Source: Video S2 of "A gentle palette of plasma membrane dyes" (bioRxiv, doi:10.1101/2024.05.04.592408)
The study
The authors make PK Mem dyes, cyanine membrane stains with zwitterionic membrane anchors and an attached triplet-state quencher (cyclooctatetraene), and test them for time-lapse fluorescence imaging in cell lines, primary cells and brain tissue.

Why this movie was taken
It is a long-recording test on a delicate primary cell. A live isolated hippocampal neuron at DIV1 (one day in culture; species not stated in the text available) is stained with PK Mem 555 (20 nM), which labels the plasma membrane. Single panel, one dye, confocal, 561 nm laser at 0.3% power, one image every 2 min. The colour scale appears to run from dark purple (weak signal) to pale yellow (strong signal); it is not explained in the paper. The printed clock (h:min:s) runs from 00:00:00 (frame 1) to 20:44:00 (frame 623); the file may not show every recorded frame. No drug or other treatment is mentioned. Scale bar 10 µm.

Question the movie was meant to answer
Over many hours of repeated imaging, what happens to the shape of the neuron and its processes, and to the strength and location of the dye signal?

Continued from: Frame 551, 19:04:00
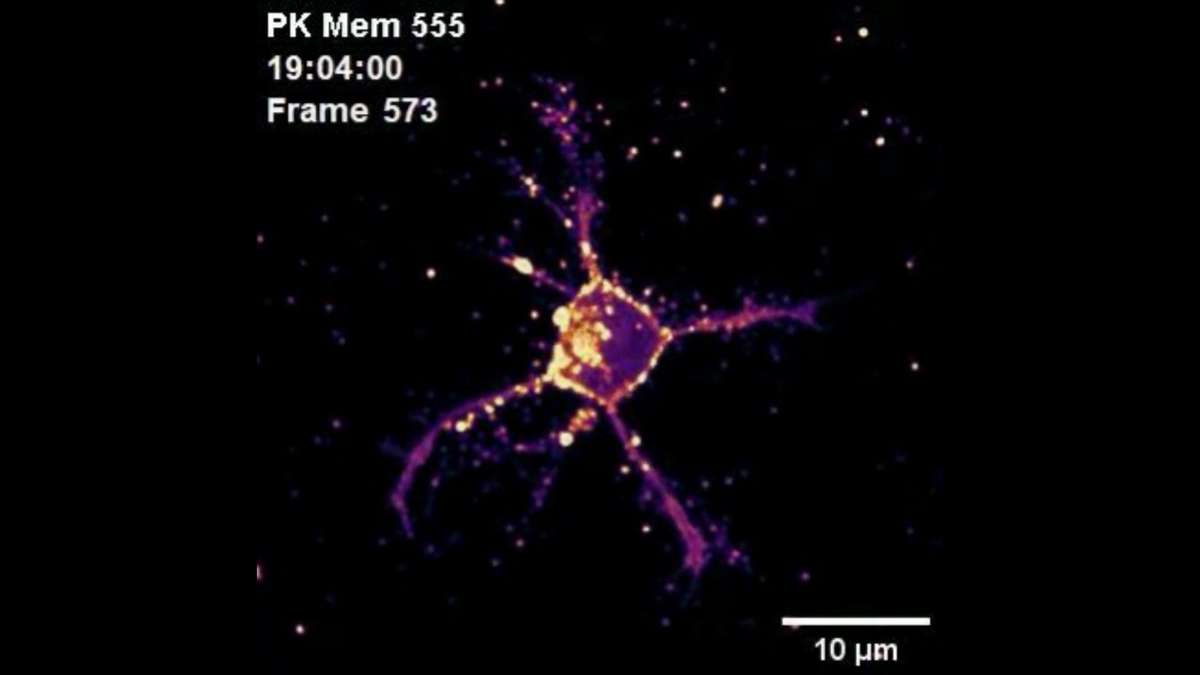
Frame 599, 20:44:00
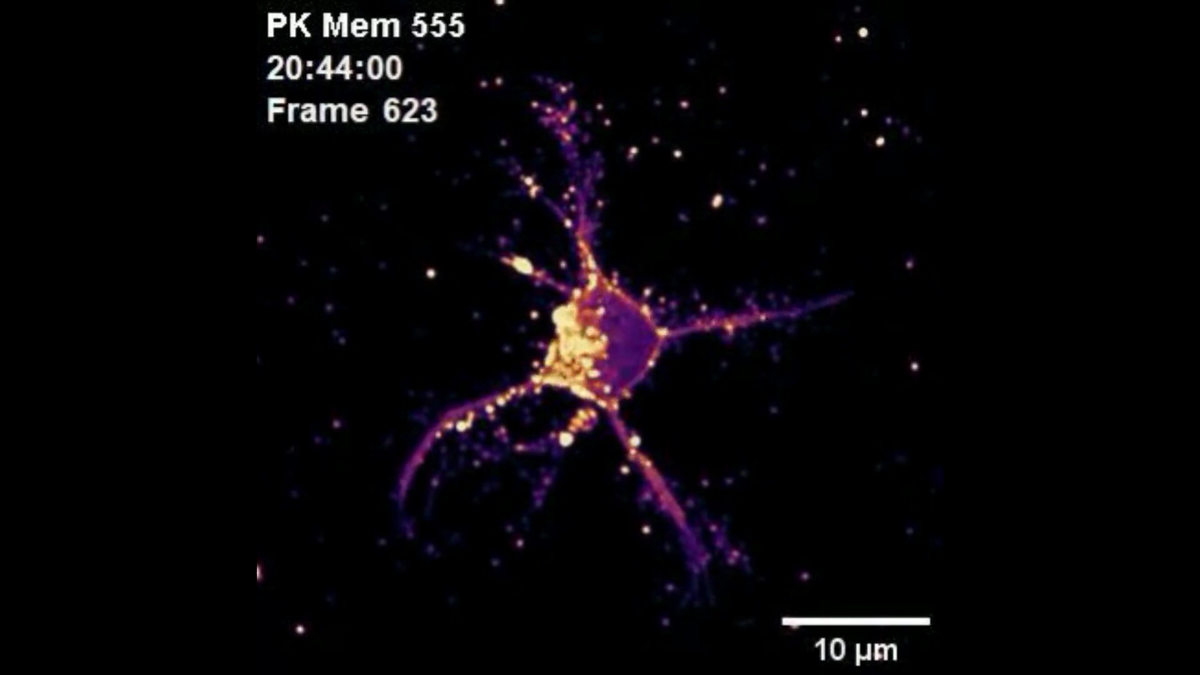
The neuron ends the recording alive and still exploring, with its probable endosome-lysosome cluster now held on one side. The cluster does not circle; it stays toward the lower-left and upper-left neurites and, by 20:44, forms a dense mass with a sharp border against the smooth, probably nuclear region. Off-cell spots dim by 20:26 and then recover, so focus drifts, but the cluster keeps its place throughout. The even soma signal at the start has given way to this internal-looking pool, consistent with endocytosis over hours, although different focal planes prevent a strict comparison.

The neurites remain unconsolidated. Bright membrane gathers at the lower-right neurite's base at 19:38, and a shaft swelling follows by 19:54, probably another actin wave; the tip splays into filopodia without clear gain. The upper neurite's side spikes at 19:20 and 20:10 both vanish, while the right tip repeatedly lengthens and shortens. The continuous shafts and persistent outline argue against fragmentation or severe bleaching, but no axon has emerged; without an unilluminated control, light exposure cannot be ruled out as a cause.

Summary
This unpolarized hippocampal neuron keeps testing its surroundings with several neurites, but none takes over as an axon. For the first 1:40 growth cones roam freely; one meets a sister neurite (0:52–1:06), turns back and forms a loop. From about 1:44 swellings leave the soma as the lower-right and right tips draw back together, and until 8:30 no neurite gains lasting length. The loop breaks at 3:58, re-forms by 4:26 and parts by 5:42. By 8:40 the soma has let go of its short neurite, leaving fixed beads on the substrate. Swellings, probably actin waves, then travel to the tips again and again, but gains last minutes to a few hours. The boldest, a 16 µm process from the right neurite (11:42–12:22), swings free and is withdrawn.

Inside the soma outline, bright puncta, probably endosomes and lysosomes, gather on one side. Between about 8:24 and 13:00 this cluster goes almost once round the soma in one direction, opposite a smooth, probably nuclear region. It then stays near the lower-left and ends as a dense mass at 20:44.

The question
The movie answers this partly. Shape is clear: main shafts stay continuous and active for 20:44, with some shortening, one neurite abandoned and no sustained outgrowth. Dye location also changes: outlines persist, but signal within the soma outline roughly doubles on the display scale by about 8 h, then holds. Endocytosis is the simplest explanation, but further uptake of free dye, surface folds and the captured bright body (1:52) may add to it. Absolute strength is unresolved. Off-cell spots dim markedly over the recording, yet they also rise and fall together, and at 8:30–8:36 the focal plane jumps upward into the soma. That jump explains much of the sharper rim and angular outline seen afterwards, and bleaching cannot be separated from focus. In the same study's 6 h movie, L929 cells with this dye also leave membrane trails and brighten near the nucleus. One neuron, without an unilluminated control, cannot show that imaging was harmless.

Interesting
1. The puncta cluster makes almost a full turn in about 4.6 h, then swings partly back (16:26–19:04). Nucleus and centrosome may turn together, perhaps before axon choice. I am confident of the turn, because focus cannot move a cluster sideways, but unsure of the cause. Imaging nuclear, centrosome and LAMP1 markers in 3D, with and without dynein inhibition, would test it.

2. One growth cone runs along its sister neurite, and the contact recurs for hours (0:52–5:42). Self-recognition may be weak at this age, or adhesion may outweigh repulsion. I am confident of the contact, but not of its mechanism or whether membranes fuse. A photoactivated cytosolic tracer could test fusion, and perturbing N-cadherin or protocadherins could test adhesion.

3. Waves repeatedly reach tips without lasting growth (for example 12:32–13:48), and tips draw back as swellings start (1:44). Elsewhere, somatic actin waves retract neurites before feeding one (PMC13538037), and wave-rich neurites elongate little (PMC5741660). The swelling timed here moved at about 0.6 µm per min, slower than the 2–3 reported there, so I am fairly sure of the pattern, less of the wave identity. Imaging actin and EB3 together, low-dose taxol, and unlit or undyed sister cultures would separate wave-driven restraint from light or dye effects.

